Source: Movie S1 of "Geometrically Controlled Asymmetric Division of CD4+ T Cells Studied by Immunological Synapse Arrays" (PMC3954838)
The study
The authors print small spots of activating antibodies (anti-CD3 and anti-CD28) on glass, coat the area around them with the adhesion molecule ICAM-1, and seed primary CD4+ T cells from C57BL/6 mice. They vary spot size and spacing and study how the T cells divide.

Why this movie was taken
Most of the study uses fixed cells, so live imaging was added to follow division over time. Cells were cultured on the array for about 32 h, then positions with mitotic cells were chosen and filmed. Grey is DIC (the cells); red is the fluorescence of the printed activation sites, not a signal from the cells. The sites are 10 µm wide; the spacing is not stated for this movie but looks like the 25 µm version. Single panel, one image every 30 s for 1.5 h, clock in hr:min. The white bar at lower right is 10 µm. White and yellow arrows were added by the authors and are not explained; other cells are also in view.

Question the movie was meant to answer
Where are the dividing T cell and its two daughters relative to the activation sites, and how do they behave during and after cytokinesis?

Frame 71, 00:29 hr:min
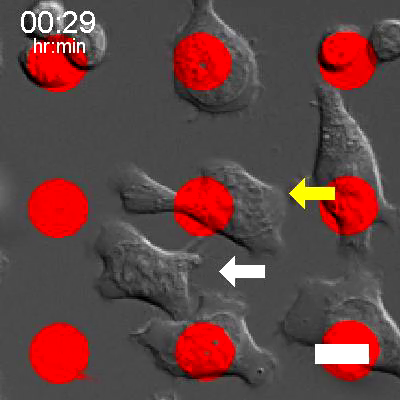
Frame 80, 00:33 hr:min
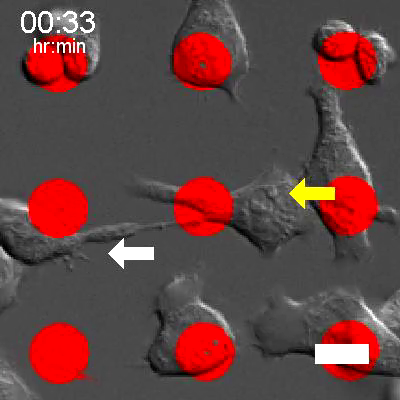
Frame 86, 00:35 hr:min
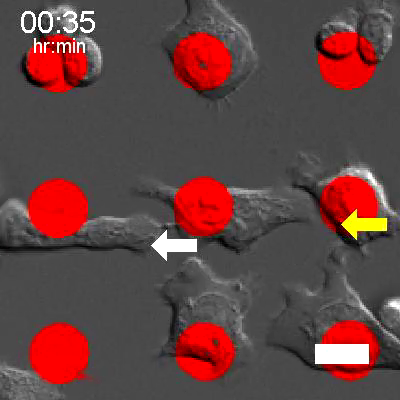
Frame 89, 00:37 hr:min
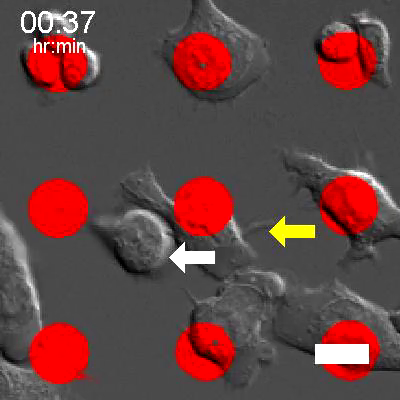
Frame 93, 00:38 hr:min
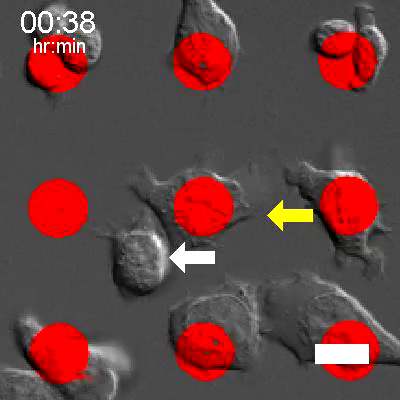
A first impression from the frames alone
Long, tense, beaded link between crawling sisters breaks beside a granule. Frames: a thin strand joins the sisters from 00:29. It lengthens (00:33), shortens (00:36), lengthens again (00:40-00:43) and parts at about 00:44-00:45, roughly 40 min after furrowing. The break lies next to a small granule that stays on the yellow-arrow daughter's process, and the other part recoils. Other tethers and retraction fibres seen here release within minutes. Established: one-sided cutting beside a midbody is a known form of abscission. Inference: this may be an intercellular bridge that survives repeated stretching by migrating T cells and is inherited by one sister. The background does not mention such a link.

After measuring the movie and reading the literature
Sister T cells stay tethered while crawling apart
In all three films of this paper, the two daughters of a dividing T cell are seen joined by a thin thread well after pinching; in one film the thread lengthens, shortens, lengthens again and parts beside a small dot that one daughter keeps.

The decisive tests cannot be run on these films: there is no tubulin, midbody or dye-exchange signal, and in 0 of 3 divisions is the link visible without interruption from furrow to break.

What is seen is clear. In Movie S1 the furrow closes near 7 min. From 29 min a thin strand joins the daughters. The gap between their margins, marked by eye, grows to about 24 um, falls to about 3 um, passes through contact, and grows to about 22 um. The strand parts between 44.5 and 45.0 min. A granule lies where the strand meets the yellow-arrow daughter's process; the gap opens on its other side, and the granule leaves with that daughter while the opposite stub collapses. Repeated frames do not explain this.

A strand between sisters appears in 3 of 3 movies: Movie S2 parts at about 34 min and Movie S3 at about 63 min. Cycling of the gap occurs in 2 of 3. A clear granule at the break occurs in 1 of 3; it was looked for and not found in S2, and is doubtful in S3. One-sided inheritance is therefore a single event.

The likeliest identity is the ordinary cytokinetic bridge. The source paper supports this: more than 95% of 68 fixed pairs joined by such fibres had tubulin concentrated in them, a test made to exclude nanotubes. Figures 2A, 4A and 5A show fibres, including the S1 strand with its beads. Against this, sisters overlap or touch for part of every film, so a thread could have re-formed, and in S1 a short thin link also appears between the white-arrow daughter and a neighbour at about frames 172-178. Non-sister contacts were not counted. The granule may be a midbody or just another swelling.

The cause of the break is untested. S1 and S2 part when long, but S1 had survived a slightly greater length and S3 parted when shorter, so length alone does not decide. 'Tense' is not shown; at times the strand looks lax.

Pulling on bridges by motile daughters and their return before the cut are known in epithelial cells (PMC9730121), and rupture by migration in fibroblasts (PMC5823655). What is left as new is small: live timing and gap cycling of the strand in three T-cell divisions, at times the paper describes partly as after cytokinesis. My search covered open abstracts only.

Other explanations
1. Membrane nanotube or contact thread drawn when the sisters touched (about 15% for the final S1 strand). For: hidden continuity at f88-94, beads, and a short thin link between non-sisters at about f172-178. Against: 3 of 3 sister pairs have it; fixed fibres of this kind are mostly tubulin-rich. Non-sister contacts were not counted, so their rate is unknown.

2. Retraction fibre stuck to the glass (about 5%). Against: it runs cell to cell, moves with both, and its stub lifts out of focus. A long tail on the lower-right cell persists for minutes in S1, so the first reader's contrast with short-lived tethers is not established.

3. Granule is debris, vesicle or membrane swelling (about 50%). For: 0 of 2 clear repeats, other beads present. Against: compact, present f94-f110, at the point of parting.

4. Mechanical rupture versus ESCRT-driven cutting: undecided. S1 and S2 part when long. Against a simple length threshold: S1 had survived about 24 um, more than the 21.8 um just before it parted, and S3 survived about 19 um and parted when shorter.

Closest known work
Nearest opened: PMC3954838 (the source) already reports and pictures tubulin-rich fibres between sister CD4 T cells, and its Fig. 5A shows these same strands. Left as new: the live timing, gap cycling (2 of 3) and one break beside a granule (1 of 3).
PMC9730121 (opened, passages): review of bridge mechanics. Daughters pull on the bridge by moving, high tension delays abscission in HeLa, daughters move toward each other before abscission, ESCRT-III cuts beside the midbody. Same: pulling and return. Differs: marked epithelial cells; here no markers, motile T cells, and S1 parted while extending.
PMC5823655 (opened, passages): fibroblast bridges ruptured by migration traction without midbody. Differs: after arrest in suspension.
PMC7594744 (abstract only): mouse ES sisters joined by bridges long after division.
PMC6174351 (abstract only): one-sided cut gives the midbody to one daughter.
Searches cover open titles and abstracts only and found no paper on live bridge stretching in motile T cells.

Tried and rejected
Artefacts: repeats every 6th frame and drift do not create the strand or break. Line profiles along the strand were noisy, gave no reliable bead spacing or width, and were not used. The strand could not be followed through the saturated red site. A length threshold for breaking failed in S1 and S3. A clear granule at the break was sought in S2 and S3 and found in 0 of 2. A clean non-sister control was sought in S1: no comparably long-lived strand was noticed, but a thin link at about f172-178 goes against exclusivity, and contacts were not counted.

